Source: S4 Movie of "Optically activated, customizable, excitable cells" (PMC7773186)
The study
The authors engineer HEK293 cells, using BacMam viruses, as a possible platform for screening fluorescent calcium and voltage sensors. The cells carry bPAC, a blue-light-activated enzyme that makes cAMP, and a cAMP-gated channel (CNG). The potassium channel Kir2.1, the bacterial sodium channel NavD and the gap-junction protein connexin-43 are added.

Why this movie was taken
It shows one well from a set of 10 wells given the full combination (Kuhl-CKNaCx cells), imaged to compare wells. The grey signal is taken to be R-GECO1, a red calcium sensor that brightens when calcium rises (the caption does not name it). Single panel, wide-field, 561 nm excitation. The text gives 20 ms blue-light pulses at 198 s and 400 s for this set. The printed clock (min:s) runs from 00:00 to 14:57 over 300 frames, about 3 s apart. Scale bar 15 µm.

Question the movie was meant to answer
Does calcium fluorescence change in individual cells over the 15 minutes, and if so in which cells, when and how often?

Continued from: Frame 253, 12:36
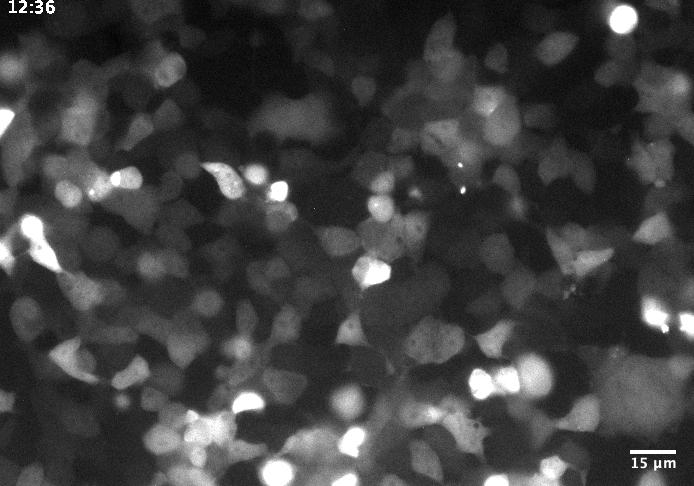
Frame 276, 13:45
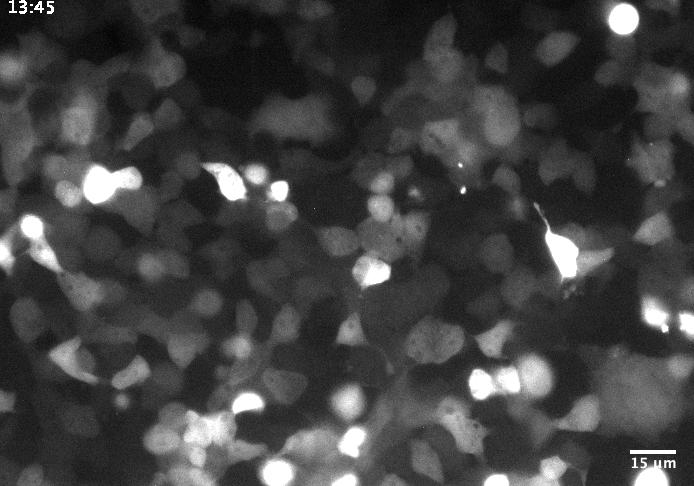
Cells that fired earlier are firing again after recovering, so single cells can cycle without a fresh pulse, now nearly four minutes after the second flash. The right-hand cell with the thin process, which flared weakly near 06:48 and saturated near 08:15, starts rising by about 13:12, saturates by 13:33 and fills its process by 13:45. Its touching neighbour again stays nearly unchanged, so their contact is probably uncoupled or the neighbour is poorly excitable.

At upper left, the punctate cell saturates again by 13:33, about 30 s after a left-hand neighbour fires near 13:00 to 13:06. Last time the punctate cell led, so this cluster has no evident fixed pacemaker; variable coupling or independent firing could explain the order.

A lower-central cell ramps from about 12:36, is saturated at 13:00 and 13:12, then drops sharply by 13:21, while a cell above the central group peaks near 13:12 and clears by 13:33. Refilled stores or recovered entry would permit such repeats. The upper-right round cell stays saturated for more than a minute, longer than in either earlier bout, which suggests that its clearance is now failing.

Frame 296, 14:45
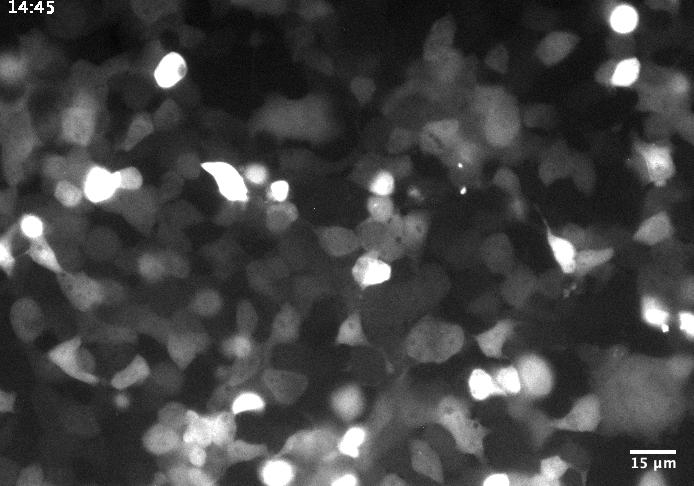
Cells keep firing singly and recruiting an occasional neighbour nearly five minutes after the second flash, so the activity sustains itself. The right-hand cell with the process stays fully saturated to about 14:20 and then begins to clear, its thin process fading before its body. At 13:51 to 13:57 a dim cell spread beside and partly under it flares, and it has recovered by 14:06. I had treated this contact zone as unresponsive; at least one cell there can fire, probably triggered through connexin-43 or ATP.

Near the upper-right round cell, a dim cell starts rising by 14:06 and saturates by 14:15, and its left neighbour rises weakly by 14:24 and subsides, perhaps a sub-threshold response, or partly glare. An upper-left cell instead ramps over about 40 s to saturation, suggesting slow entry or release before the final surge. The wedged cell at upper left, silent since its oscillations with the broad cell, fires once near 14:27 while the broad cell stays quiet, so their coupling no longer shows. A right-edge cell (from 14:36) and the round cell above the central group (by 14:45) fire far apart, probably independently. The central and upper-right round cells stay calcium-loaded.

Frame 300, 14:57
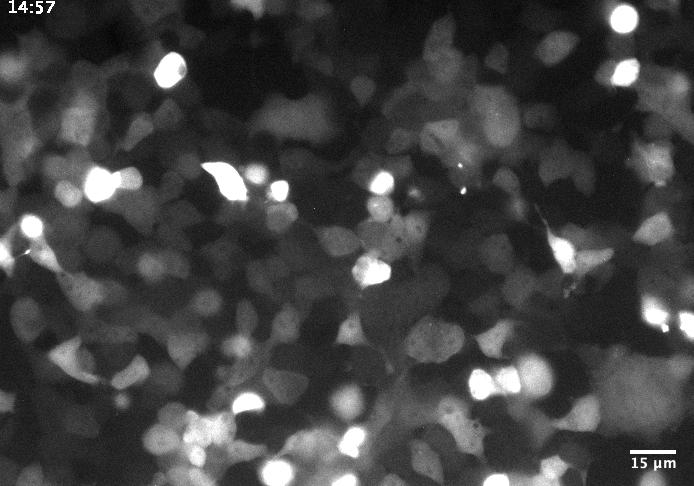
The movie ends with the cells still working independently: some clear calcium slowly while a new one fires, nearly five minutes after the second flash. The right-edge cell that began rising at 14:36 fades to moderate, and the right-hand cell with the process keeps dimming while its core stays saturated, its touching neighbour unchanged; slow pumping by PMCA and SERCA would do this. The round cell above the central group peaks around 14:51 and has barely begun to fall, with no new recruit below it. At the top edge, a cell brightens well above baseline by 14:57, too far from the others to suggest a relay.

Across the 15 minutes, calcium behaves in two ways. Single cells fire at irregular intervals from the start, some repeatedly and sometimes recruiting neighbours, with many staying dim and a few staying loaded. On top of this, the flash at 05:00 is followed within seconds by the only sheet-wide response, while the flash at 10:00 draws almost none. Light is therefore a strong trigger once, but not needed for firing. Without unstimulated or connexin-free controls, cAMP's role between flashes and the coupling route stay inferred.

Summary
These HEK293 cells were built so that blue light makes cAMP (bPAC), cAMP opens CNG channels, and calcium entry and NavD firing follow, with connexin-43 linking neighbours. In the movie, calcium, presumably reported by R-GECO1, rises first as separate transients in single cells, before any light. Two one-frame, whole-field flashes, at 05:00 and 10:00, most probably mark the blue pulses, because blue light photoactivates R-GECO1 (PMC3586699). The text's 198 s and 400 s match them if frames were 2 s apart, so durations read from the printed clock may be too long by half.

After the first flash the sheet responds together: rises begin within 3–6 s, peak near 05:24–05:27, reach about a quarter of the measurable cell area, and are mostly over by 06:03. After the second flash only about 3% rises, no more than at other times. Local relays run without fresh light at upper left (06:30–07:09) and upper right (08:57–09:21), with weaker clustered firing near 11:21. Some recruits jump from dim or moderate to saturated within 3 s, suggesting regenerative release or entry.

Most responders clear calcium within seconds to a minute, probably through SERCA and PMCA. Some fire again, a few stay loaded for minutes, and many remain dim. Firing continues to 14:57.

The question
Yes: calcium fluorescence changes in many individual cells, irregularly throughout and in one common burst after the 05:00 flash. The upper-right round cell saturates three times, near 01:15, near 08:15 and from about 12:30 to the end. The right-hand cell with a process flares near 06:48, saturates near 08:15 and again from 13:33. Two touching upper-left cells oscillate together, peaking near 07:09, 07:26, 07:44, weakly near 08:09, then 08:33 and 08:56.

The movie answers which cells and when clearly for visible transients, but how often only partly: saturation, overlap and frame interval hide events, and I did not trace every cell. It cannot show differences between wells.

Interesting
1. Light recruits the sheet once. The first flash is followed by far more rises than any other period; the second is not. Lasting cAMP or its faster breakdown, desensitized entry or emptied stores could explain this. I am confident of the timing, less so that the flashes are the pulses. Two other movies of the study show the same flash, burst and weaker second response. Test with a cAMP sensor, longer gaps between pulses and no-bPAC wells.

2. Selective, partly coupled neighbours. Two touching cells oscillate in step about 18–24 s apart, and at 09:15 a recruit brightens first on the side facing its active neighbour. Yet touching cells also keep separate levels at 09:24–09:30, and during the light burst neighbours are at most slightly closer in timing than chance. Connexin-43 may pass IP3, calcium or depolarization, or cells may release ATP; high calcium can close gap junctions (PMC8658047). Unmodified HEK293 cells already make Cx43 and Cx45 (PMC11346430), so a test needs cells lacking both, plus apyrase.

3. Firing without light. Dark bPAC activity, which can raise resting cAMP (PMC8522238), the imaging light or the added channels could sustain it. I am confident that it precedes the first flash, not of the cause. Test with no-bPAC and no-pulse wells, and CNG, NavD or store-release blockers.

